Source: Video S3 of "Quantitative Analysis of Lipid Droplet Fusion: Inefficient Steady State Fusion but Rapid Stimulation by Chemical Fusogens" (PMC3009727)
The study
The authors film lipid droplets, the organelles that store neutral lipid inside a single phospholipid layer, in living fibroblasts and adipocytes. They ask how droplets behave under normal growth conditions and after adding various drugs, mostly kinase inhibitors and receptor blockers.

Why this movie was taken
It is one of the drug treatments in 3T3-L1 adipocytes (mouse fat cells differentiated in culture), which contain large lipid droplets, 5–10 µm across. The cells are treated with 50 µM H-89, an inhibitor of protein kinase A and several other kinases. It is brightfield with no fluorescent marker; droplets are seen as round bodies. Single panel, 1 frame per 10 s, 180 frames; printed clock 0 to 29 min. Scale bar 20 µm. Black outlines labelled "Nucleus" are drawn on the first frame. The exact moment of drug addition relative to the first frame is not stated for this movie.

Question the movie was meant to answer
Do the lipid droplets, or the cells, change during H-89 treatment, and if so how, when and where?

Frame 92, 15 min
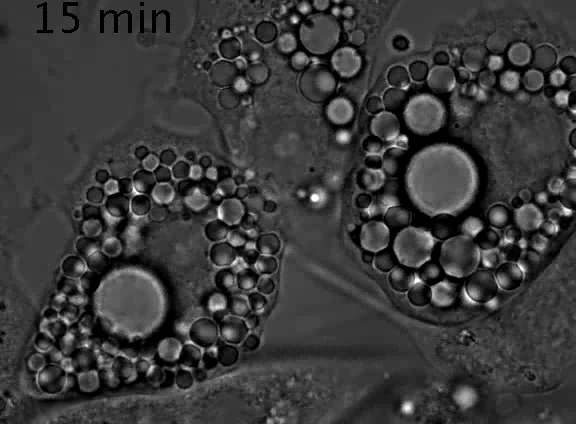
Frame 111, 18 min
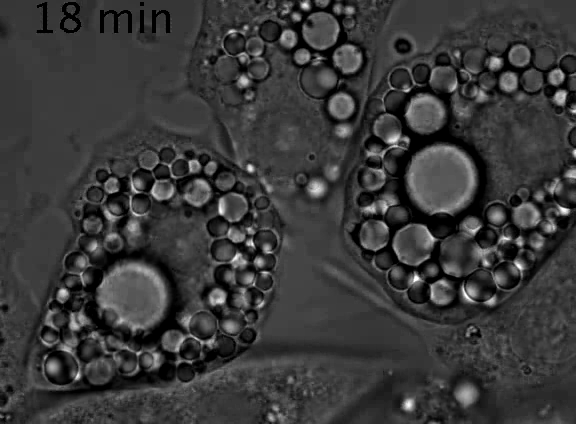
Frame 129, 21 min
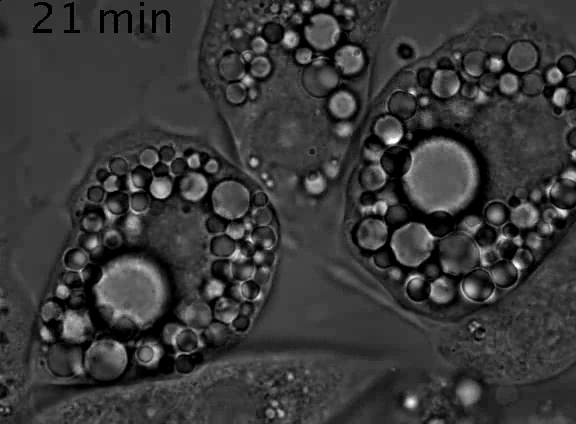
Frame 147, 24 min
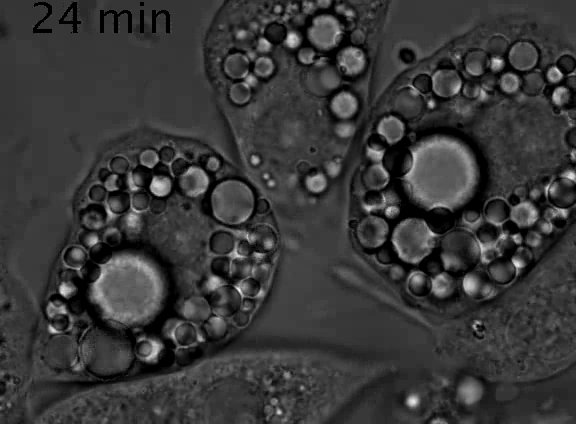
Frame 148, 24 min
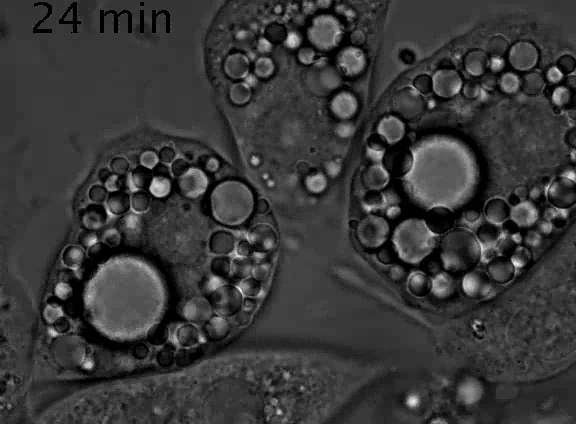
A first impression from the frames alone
After about 15 min of stable contact, droplets start fusing and consolidate in an accelerating cascade. Seen: through about frame 87 the droplets touch and crowd but can be followed separately. From frames 92-98, neighbours vanish as adjoining droplets enlarge and round up. By frame 180 the left and right cells hold far fewer, larger droplets. Established: coalescence conserves neutral lipid and reduces surface area, so it differs from lipolysis and from slow directional lipid transfer between contacting droplets. Inference: contact is not rate-limiting. The delay suggests that a coat, phospholipid or drug level at the surface slowly reaches a threshold. H-89 could act through a kinase or as an amphiphile at the droplet surface, and this movie cannot tell which.

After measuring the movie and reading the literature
Touching fat droplets merge after fifteen-minute drug delay
In two of three fat cells filmed in the drug H-89, packed fat droplets touched for about 15 to 20 minutes without clear merging and then fused abruptly, a delay the source paper itself already reports.

The cause of this fusion cannot be tested from the movie: there is no vehicle adipocyte movie, no z-stack, no surface probe and no stated time of drug addition. What follows concerns three adipocytes in one field.

Delayed fusion is clear in two of the three. In the left cell, droplets are packed against one another for about 14 minutes and stay separate. A detector of abrupt local change gives no events in frames 6-90 and 82 in frames 91-180. Strips show neighbours becoming one round body, often within one 10-second frame, with first clear cases at frames 97-105. The right cell follows at about 120-129. One by-eye count of the left field falls from about 89 to about 36 droplets, so the detector overcounts. Two of two fitted mergers conserve volume within about 15%. Droplets in the third, sparser cell mostly persist through the same frames, with one doubtful loss.

Some measurements count against a neat account. At a lower threshold the right cell has 16 early detections; those inspected were focus change or jitter, but not all were inspected. The left cell retracts and packs tighter during the lag, so contact was not constant.

'Accelerating cascade' is not confirmed. Left detections per five minutes are 20, 34 and 28. The early rise is suggestive (p=0.08) and nothing rises afterwards; the right cell gives 14 then 16 after its onset.

Other movies agree in kind: adjacent droplets fuse in four of four drug movies and in none of one untreated movie. None tests the H-89 lag in adipocytes.

The reader's inference that contact is not enough is supported, though contact is still needed. A slowly reached surface threshold is untested. The paper's dose mismatch with PKA and its perilipin patches before fusion favour a surface action, but the strongest fusogen lacks the naphthalene feature the authors point to, and they say the mechanism was not found.

The finding is in the source paper, which gives fusion 16.6±2.6 minutes after H-89, stability after 42.4±3.1 minutes, a DMSO control without fusion, and conserved volume in 60 events. Work on artificial droplets also names monolayer fusion, not contact, as the bottleneck. What is left is the timing within two single cells, too little to claim as new.

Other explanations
1. Focus or height change only. For: focus drifts, chiefly frames 2-60, and some droplets fade. Against: abrupt loss with partner growth, volume match in 2 of 2, and upper-cell droplets persisting in the same frames. 0.03.
2. Cell contraction presses droplets into fusing. For: retraction and packing come first, and the sparse cell hardly fuses. Against: paper saw no fusion with trypsin, nocodazole or cytochalasin D, data partly not shown; S4 clusters in a spread cell fuse. Sole cause 0.07; helper of contact 0.4.
3. Kinase inhibition as main cause. For: H-89 and ML-7 share targets, and ROCK or other kinases are not excluded. Against: PKA dose mismatch and fusion by beta-blockers. 0.2.
4. Slow directional lipid transfer. Against: completion within one or a few 10-s frames. 0.02.
5. The clock does not start at drug addition. For: not stated for this movie. Against: onset near the paper's mean. Undecided; it affects the lag length, not the fusion.

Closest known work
Nearest: PMC3009727, the source paper (opened). Same drug, cells, lag, volume conservation and surface hypothesis. Left as new: only the event timing within single cells, and that is weak.
PMC12692553 (passages opened): in protein-free artificial droplets monolayer fusion, not contact, is the bottleneck. Same principle; no drug, no cells.
Abstract openings only, not opened: PMC3145623 (phosphatidic acid, large yeast droplets), PMC4755750 and PMC3237475 (CIDEA and FSP27, protein-driven enlargement); they differ in being genetic or protein-driven.

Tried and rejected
Whole-frame difference: dominated by focus and droplet motion. Detector at threshold 14-15: false early hits, 16 in the right cell before frame 91. First left-cell circle fit locked onto a wrong edge, redone. Detector on S4: swamped by early change, no onset obtained. My first claim that the left rate is flat from onset rested on a window chosen afterwards; with fixed 30-frame windows it is narrowed to 'no rise after the first 5 min'.

